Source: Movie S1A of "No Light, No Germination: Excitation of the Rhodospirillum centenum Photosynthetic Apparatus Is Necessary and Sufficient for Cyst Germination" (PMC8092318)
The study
R. centenum is a photosynthetic bacterium that can form dormant, desiccation-resistant cysts, in clusters covered by a thick polysaccharide coat (exine). The authors test which environmental cues, including light and nutrients, affect cyst germination, using wild-type and mutant strains.

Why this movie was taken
It is the wild-type half of a pair; the other movie shows a mutant without a functional photosynthetic reaction center. Cyst-containing wild-type colonies were grown in the dark on high-nitrogen plates, briefly sonicated and placed on a nutrient-containing CENS pad (1% agarose) at 37°C. The sample can contain both cysts and vegetative cells. The microscope light stayed on throughout. Single greyscale view, inverted microscope, 60× oil objective; no fluorescent marker is described. Printed clock: 0 to 960 min over 193 frames, so about 5 min per frame (the caption says 12 h; the text says every 5 to 10 min). No scale bar. Black areas around the image contain no data.

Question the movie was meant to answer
What, if anything, happens to wild-type cysts kept on this medium under continuous light, and when?

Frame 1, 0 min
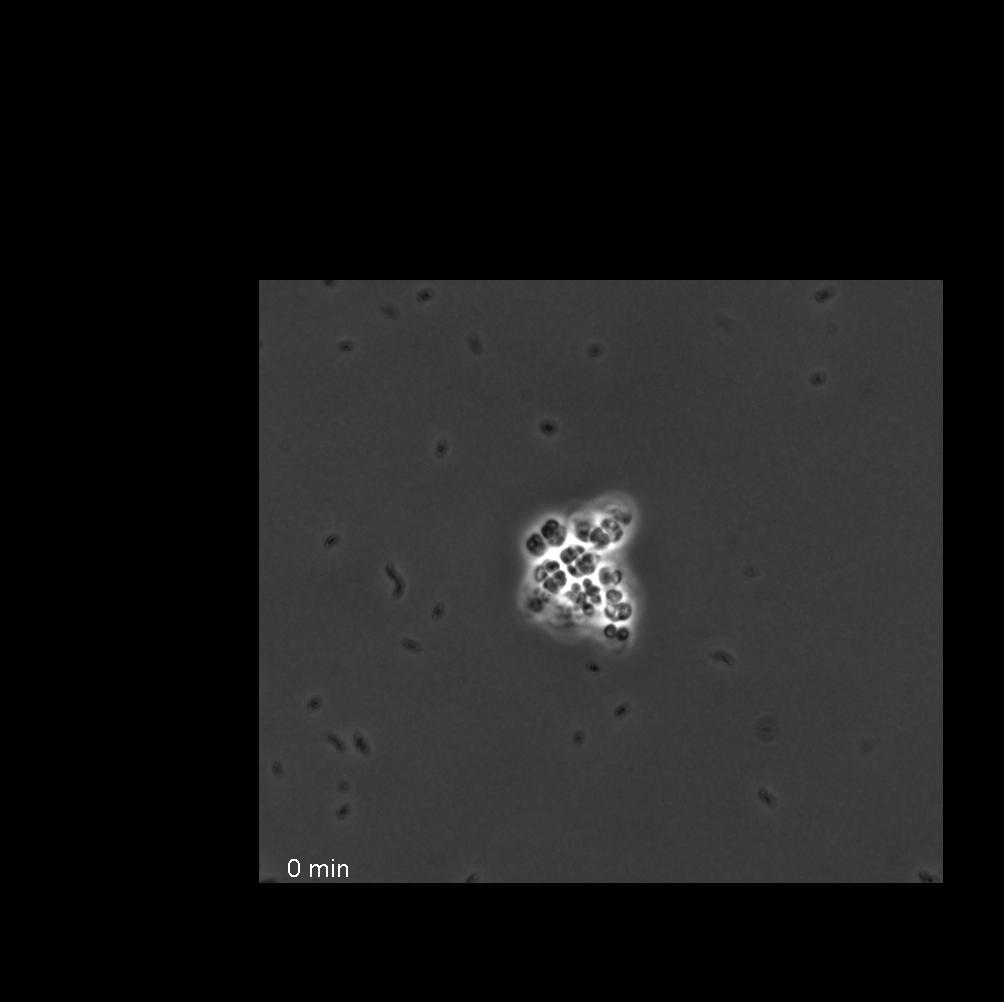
The cluster at the centre is a colony fragment of *R. centenum* cysts: about two dozen rounded cells, in pairs and tight packets, held together by what is probably their shared exine. The coat shows as a pale, lobed margin reaching beyond the cells, although the phase halo adds to the brightness between packets. Mottled interiors in several cells are probably storage granules, such as the polyhydroxybutyrate known from these cysts. Scattered around the cluster are small dark rods and one longer curved cell, most likely vegetative cells, which have no such coat; sonication may have freed some of them.

In other work, starving cells round up, stop dividing and build this coat, which lets them survive drying. To germinate, a cyst must sense better conditions, restart metabolism, open or leave the exine and resume elongation and division. Here nutrients and light arrive together after growth in the dark. The wild type has a working reaction center, so it can turn light into proton-motive force; comparison with the mutant asks whether germination depends on that.

At 0 min the cysts still look dormant: they are round and packed, with no cell visibly emerging. One frame cannot show viability. The free cells also matter as a caution, since their growth could be mistaken for germination.

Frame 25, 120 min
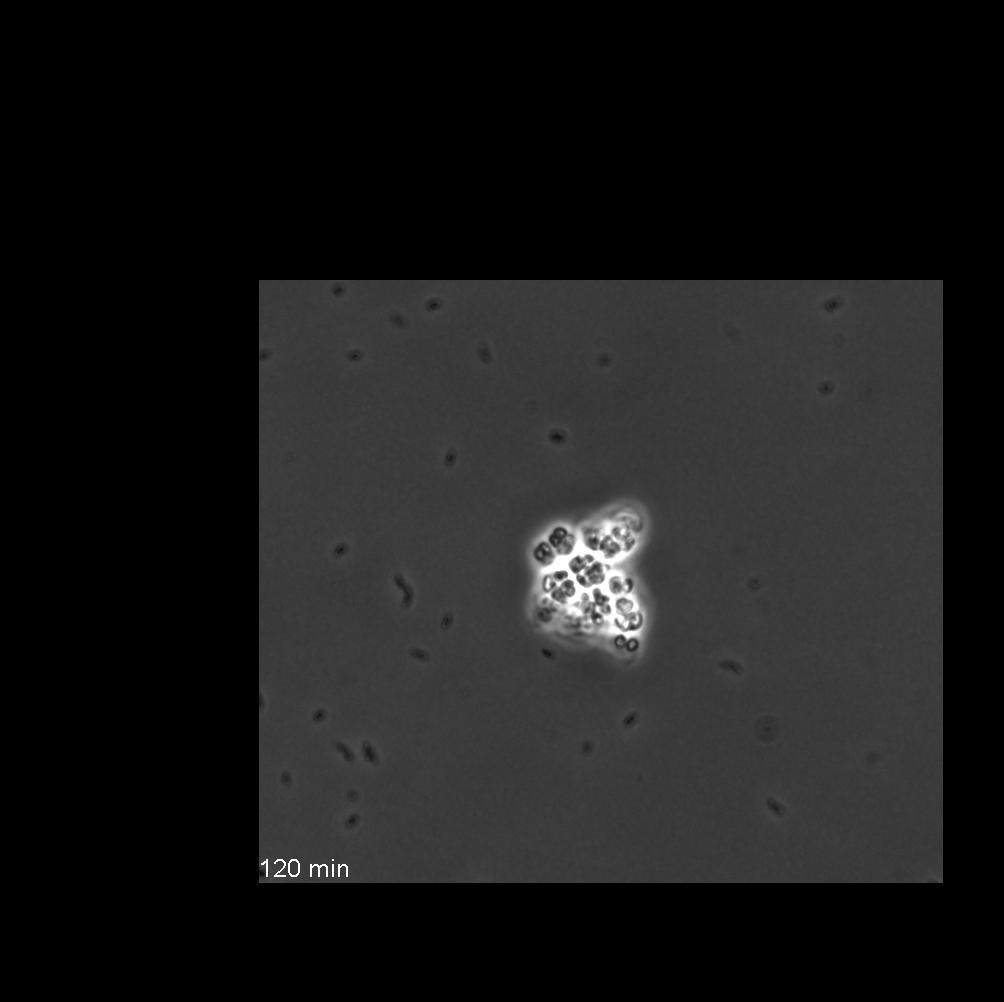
The cysts are still packed in their original pairs and packets after two hours of light and nutrients, with no cell emerging, elongating or dividing. The cluster is already swelling very slightly, however: its packets move apart smoothly from the first half hour and enclose about 4% more area by 120 min, while the free cells keep their spacing. Slow water uptake by the cysts or coat would fit, as would the first enlargement of reviving cells; slight early swelling is also known from other *R. centenum* germination movies (PMC7117780). Resumed respiration or protein synthesis would not show in phase contrast.

Cyst interiors gradually become paler, with crisper rims and clearer bright inclusions. That could reflect water uptake or changes in storage granules, but the cluster settling through focus could look the same, so I would not call it activation yet.

The free cells fail to grow: the curved cell and the short rods keep their size and number. They may be lagging after dark growth or damaged. One rod below the cluster hops several body lengths along its edge between 60 and 70 min, then stays put while its neighbours hold their positions. This could be a brief bout of flagellar motility or passive movement in the liquid film.

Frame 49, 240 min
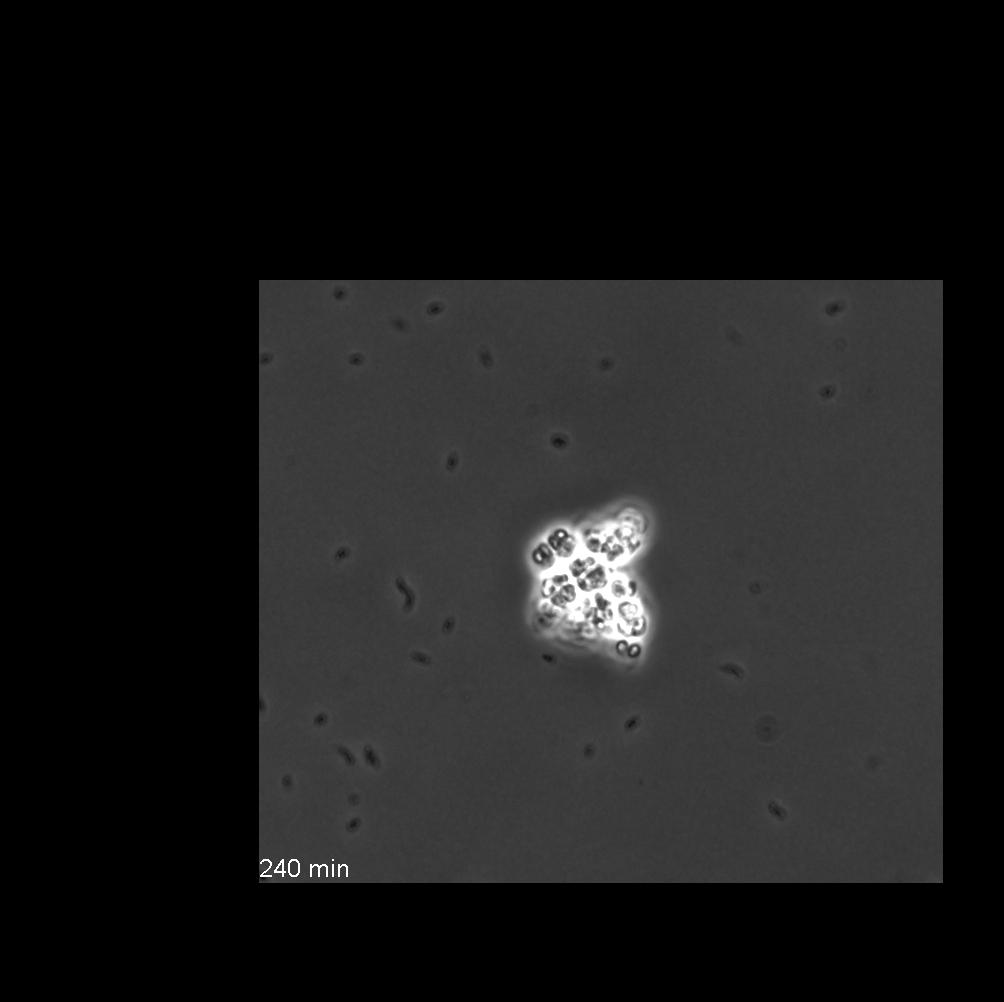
The cysts remain enclosed at four hours, but the cluster is expanding from within. The packets have moved apart steadily, so the area they span is now about 12% above the start, compared with about 4% at 120 min, while the free cells keep their spacing. The upper lobe and the lower-right packets spread most, by roughly a quarter since the start, and the coated margin reaches farther with them. The gradual spread would fit cysts taking up water or slowly enlarging as metabolism restarts, with their neighbours and the exine pushed outward. Hydration of the coat alone, or the fragment flattening on the agarose, could also do this.

Several cysts now show sharper bright inclusions, notably in the large pair at the upper-left edge and a packet on the opposite side. Remodelled storage granules are possible, though focus still affects this contrast. Focus cannot explain the outward movement of the packets themselves.

No cyst has left the coat or clearly elongated. The free rods and curved cell also show no growth or division, so nutrients and light have not visibly stimulated them either.

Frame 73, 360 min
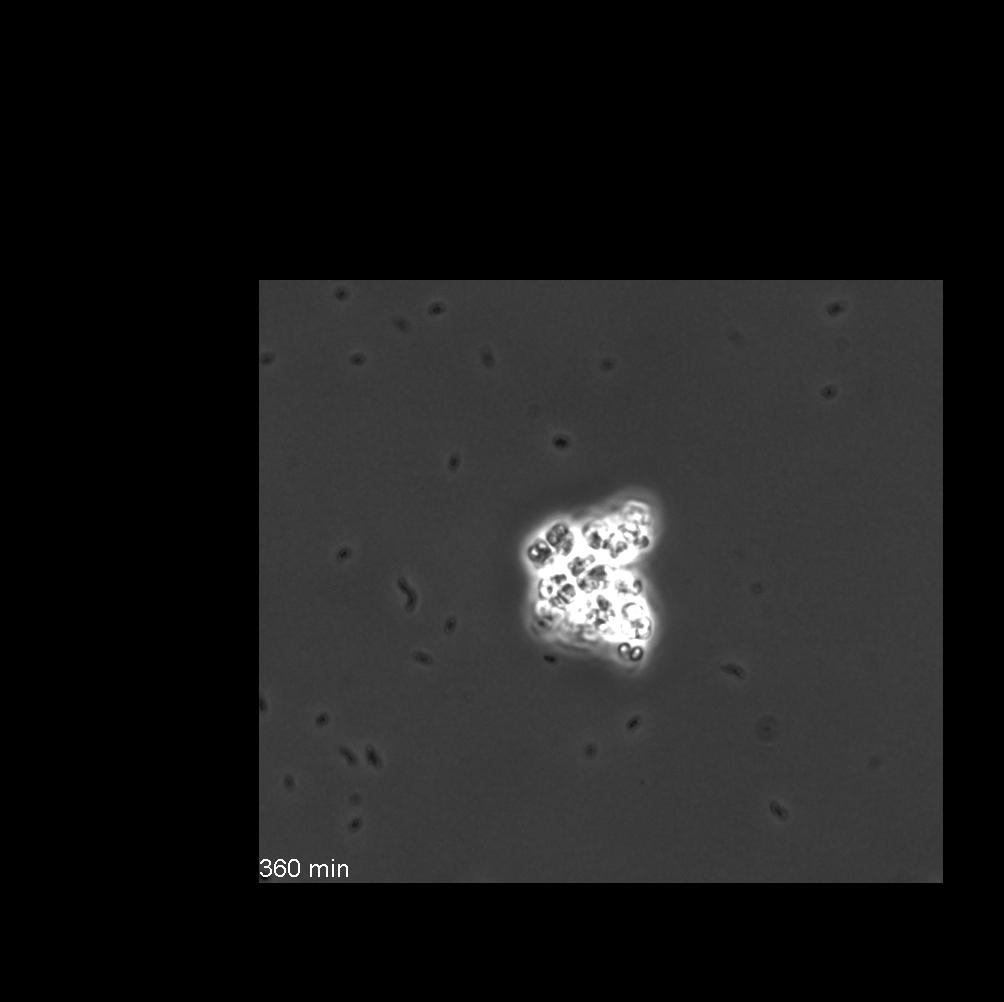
The cysts are probably enlarging inside a still-closed coat. The packets now span about 28% more area than at the start, and the spread is speeding up: about 8% over the two hours before 240 min, then about 14% by 360, while the free cells keep their spacing. Simple wetting of the exine should finish early and slow down, so renewed synthesis and growth fit better, although flattening of the fragment remains possible. Swelling alone does not need photosynthesis or prove germination: in the companion movie a cluster without a working reaction center spreads by about a quarter in the same time, but with a rate that falls rather than rises.

The response is uneven. The upper lobe has gained nearly half in area and the right-hand packets about 40%, but the left and bottom packets and the small pair at the lower tip only about a fifth, so those cells lag. In the upper-left pair, one cell loses much of its sharp bright inclusion while its partner's becomes prominent. Granule use or rearrangement is possible, but cell tilt or focus could also do this.

No cyst has emerged. The free cells still neither elongate nor divide, so their growth cannot account for the expansion.

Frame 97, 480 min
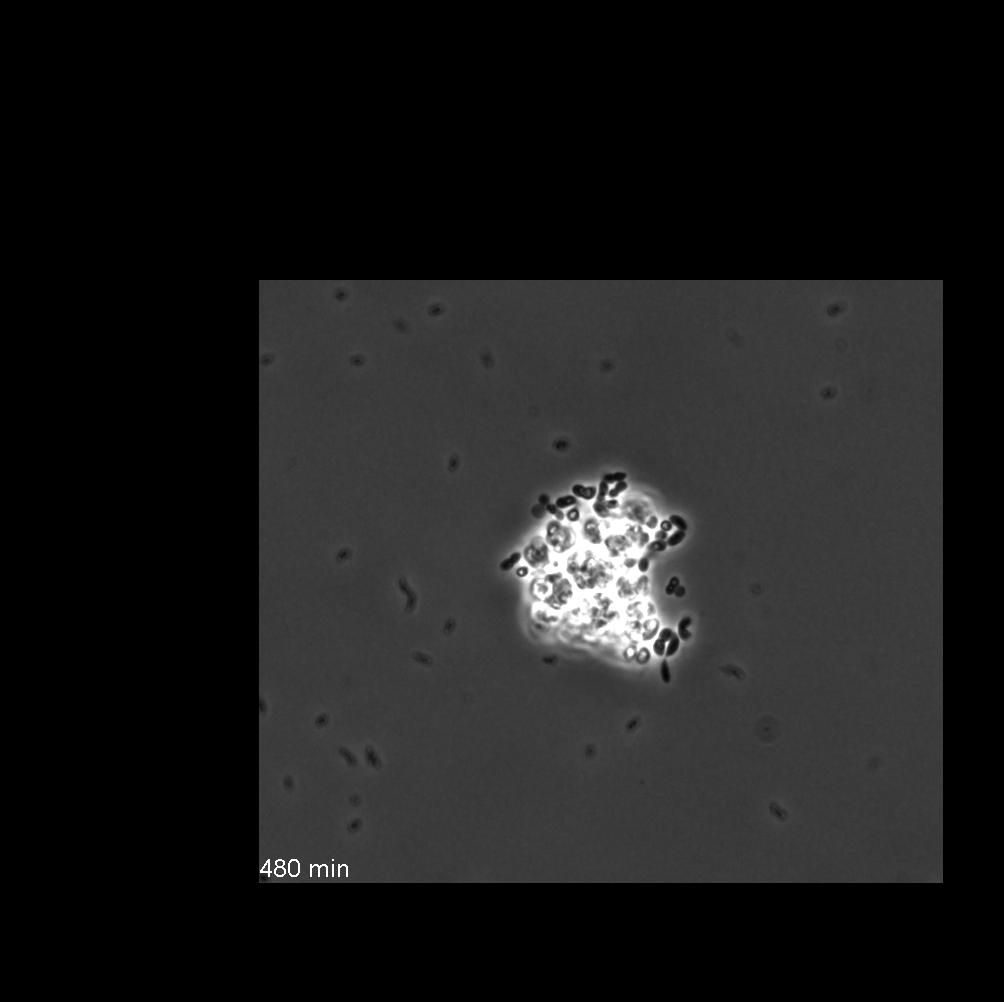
The cysts are now germinating: vegetative-looking cells are escaping from the cluster. All are inside at 380 min; by 385 one bulges out beside the notch, and by 390 two bodies lie outside. A separate exit follows at the upper-left packets by 405, then others at the upper lobe and left flank by 465–470, and at 480 about two dozen cells fringe much of the border. The free cells hold their positions, so the newcomers come from the cluster. Separate exits suggest that the exine gives way locally, perhaps through enzymes plus pressure from the enlarging cells.

Some freed cells move. One constricted rod travels nearly three body lengths along the edge between 410 and 420 min, pivots at the lower tip, then settles by about 435, and a dark pair with a pale round body turns and wanders near the notch. Brief motility fits, since motile pairs leave these cysts in other work (PMC7117780), although drift in the liquid film is possible. The pale bodies may be the emptied coats reported there. The rod's waist thins by 465, as expected of a dividing cell.

Most packets remain inside, so germination is asynchronous. The free cells still do not grow, so many are probably inactive or dead. Only the mutant comparison can assign a role to photosynthesis.

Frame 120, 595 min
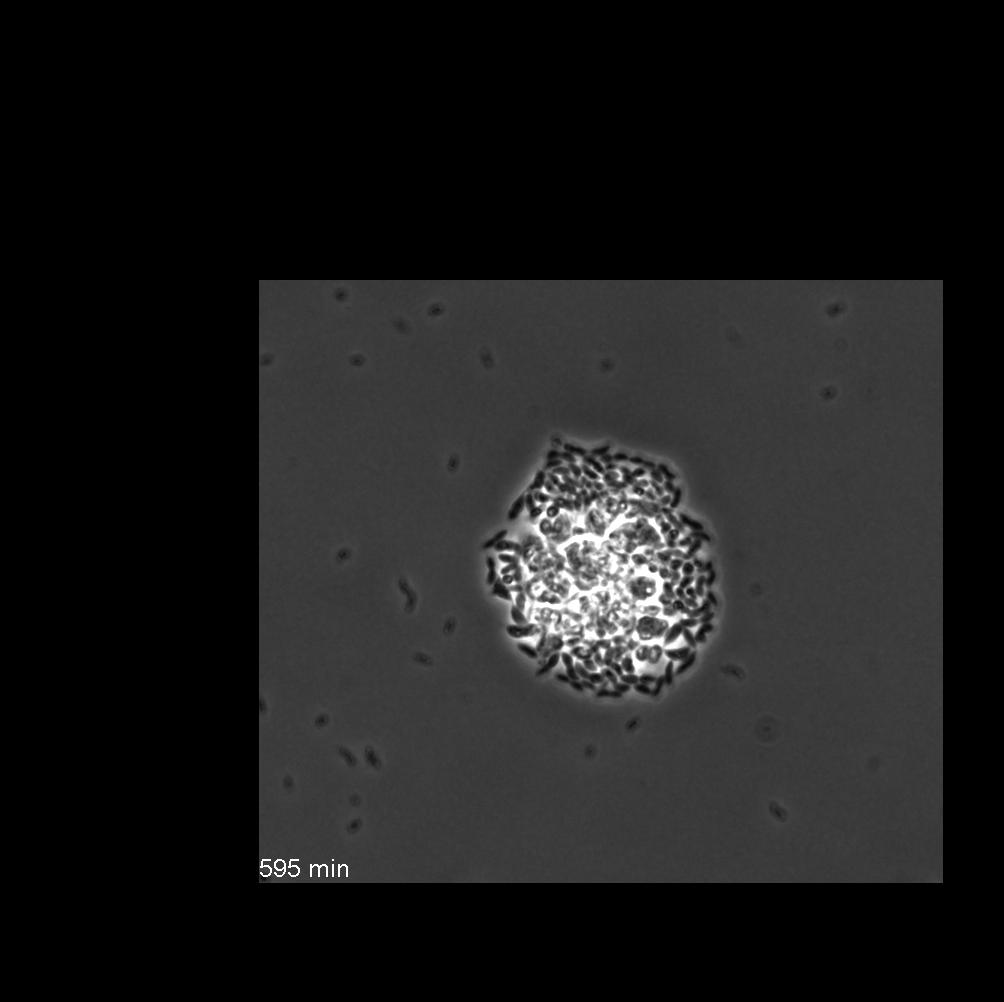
Germination is spreading to most of the cluster, and its products are now growing as vegetative cells. The two dozen emerged cells become more than a hundred, in a nearly continuous fringe. Release comes in local bursts: the upper lobe fills with dark cells between 480 and 485 min, several cells appear together under the lower margin by 490, the notch fills between about 505 and 520, and the lower margin fills abruptly between 545 and 555. Those jumps are too fast for division, so whole packets probably open as their shared coat gives way; the pale coat folds along the lower edge disappear as cells replace them.

Division adds to this. At the lower right, a single rod lengthens and constricts between 520 and 530 min and is two rods end to end by 545. Chains also form without division: on the left edge, cells squeezing from a packet line up beneath an earlier pair by 540. Many outer cells are also slimmer than the plump first emergers, suggesting a return to vegetative shape. They stay crowded together, with no clear swimming away.

Several central packets remain compact, and the lagging pair at the lower tip is still two closed cells, though larger and more oval than before, so asynchrony persists. The scattered free cells still do not grow, although the expanding fringe reaches two of them.

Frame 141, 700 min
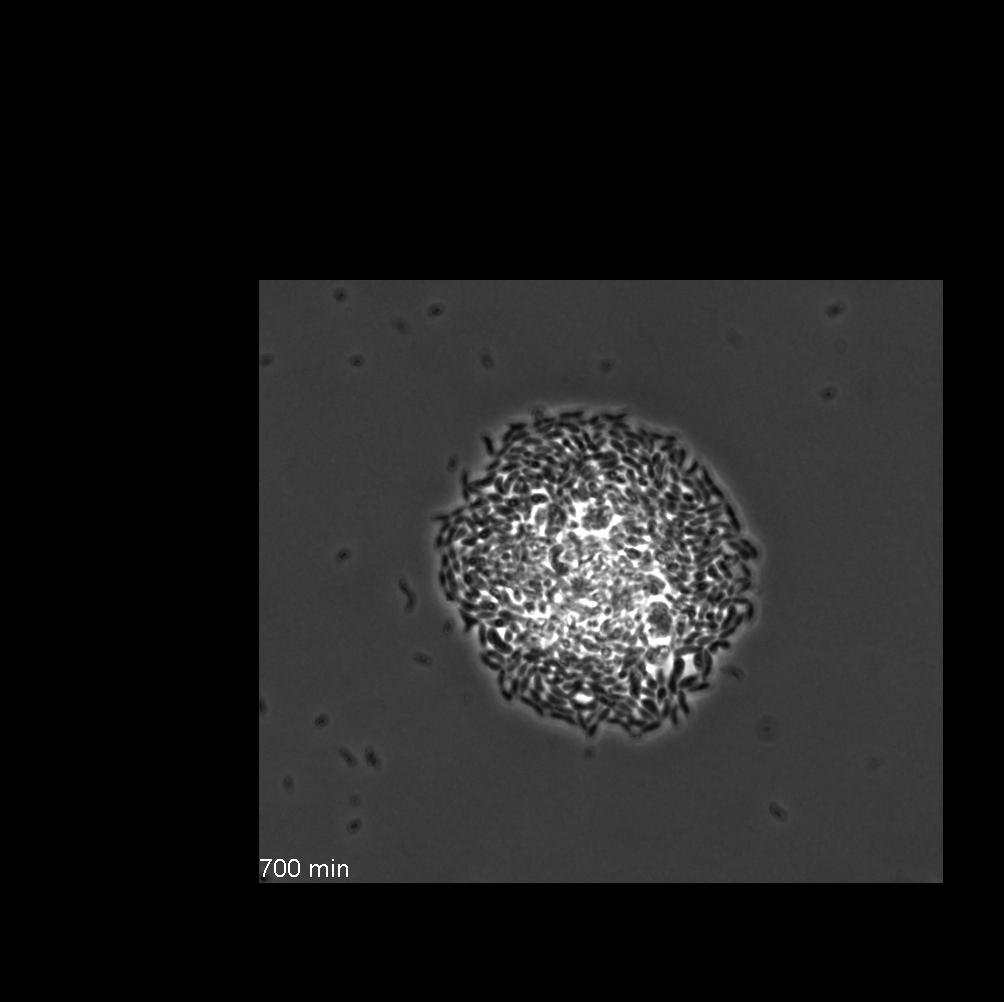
The germinated cells are turning the cyst cluster into a growing vegetative microcolony. It covers roughly 1.7 times its 595-min area, and the expansion is now fairly steady all round, as expected when many cells elongate, divide and push their neighbours outward. Release still contributes: a compact packet right of centre breaks up between about 610 and 630 min, and packets on the left flank give way to crowded cells between about 610 and 650, closing the pale gap below the upper lobe. Cells probably also stack over the middle, so area alone cannot give a doubling time for cell number.

A few packets hold out, notably one above the centre and one at the lower right, so some cysts still have not opened. Beside the latter, the lagging pair stays two-lobed until about 650, then becomes a single mottled body by 700. Its cells may be dividing inside their coat, or tilting and overlapping, so it can no longer be called simply inert.

The daughters stay packed rather than swarming off, perhaps confined by the agarose or held in remaining coat. The colony's edge overruns or reaches several free cells, but those still in view have not grown.

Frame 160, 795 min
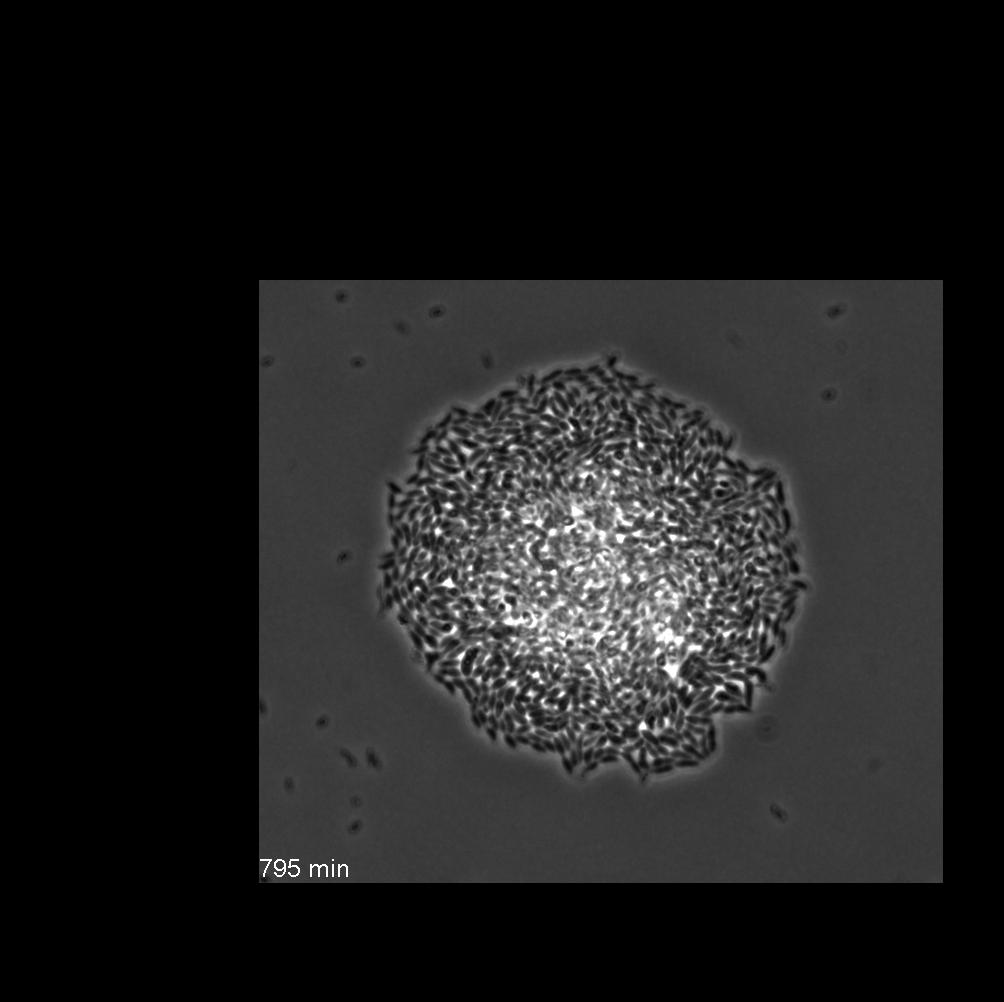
The germinated cells keep growing as a vegetative colony, which again covers 1.6–1.7 times its earlier area, this time within 95 min. Similar proportional expansion over two intervals fits sustained elongation and division more than bursts of release. Area doubles in a little over two hours, but stacking over the paler centre means cell number may rise faster. Crowded rods align in local patches and close the open pockets, the lower one by 750 min and the lower-right one by 795.

Few cysts remain recognisable. The compact lower-right packet blurs quickly between 750 and 765 min, while the one above the centre fades more gradually. The free cells stay sharp, so this is not a general change of focus: the packets may have opened, or been covered by daughter cells. The lagging pair remains one mottled body until about 750; by 795 two small ring-like bodies lie there, which could be its remaining cells or neighbours pressed against it, so its fate is unclear. A few emerged cells also stay plump, notably at the lower left.

The colony now extends far beyond the original coat, so exine is unlikely to hold its outer cells together; agarose confinement is likelier. Its edge reaches the curved cell by 750 min and seems to push it outward, since a pale curved outline then travels at the margin. Distant free cells still do not grow.

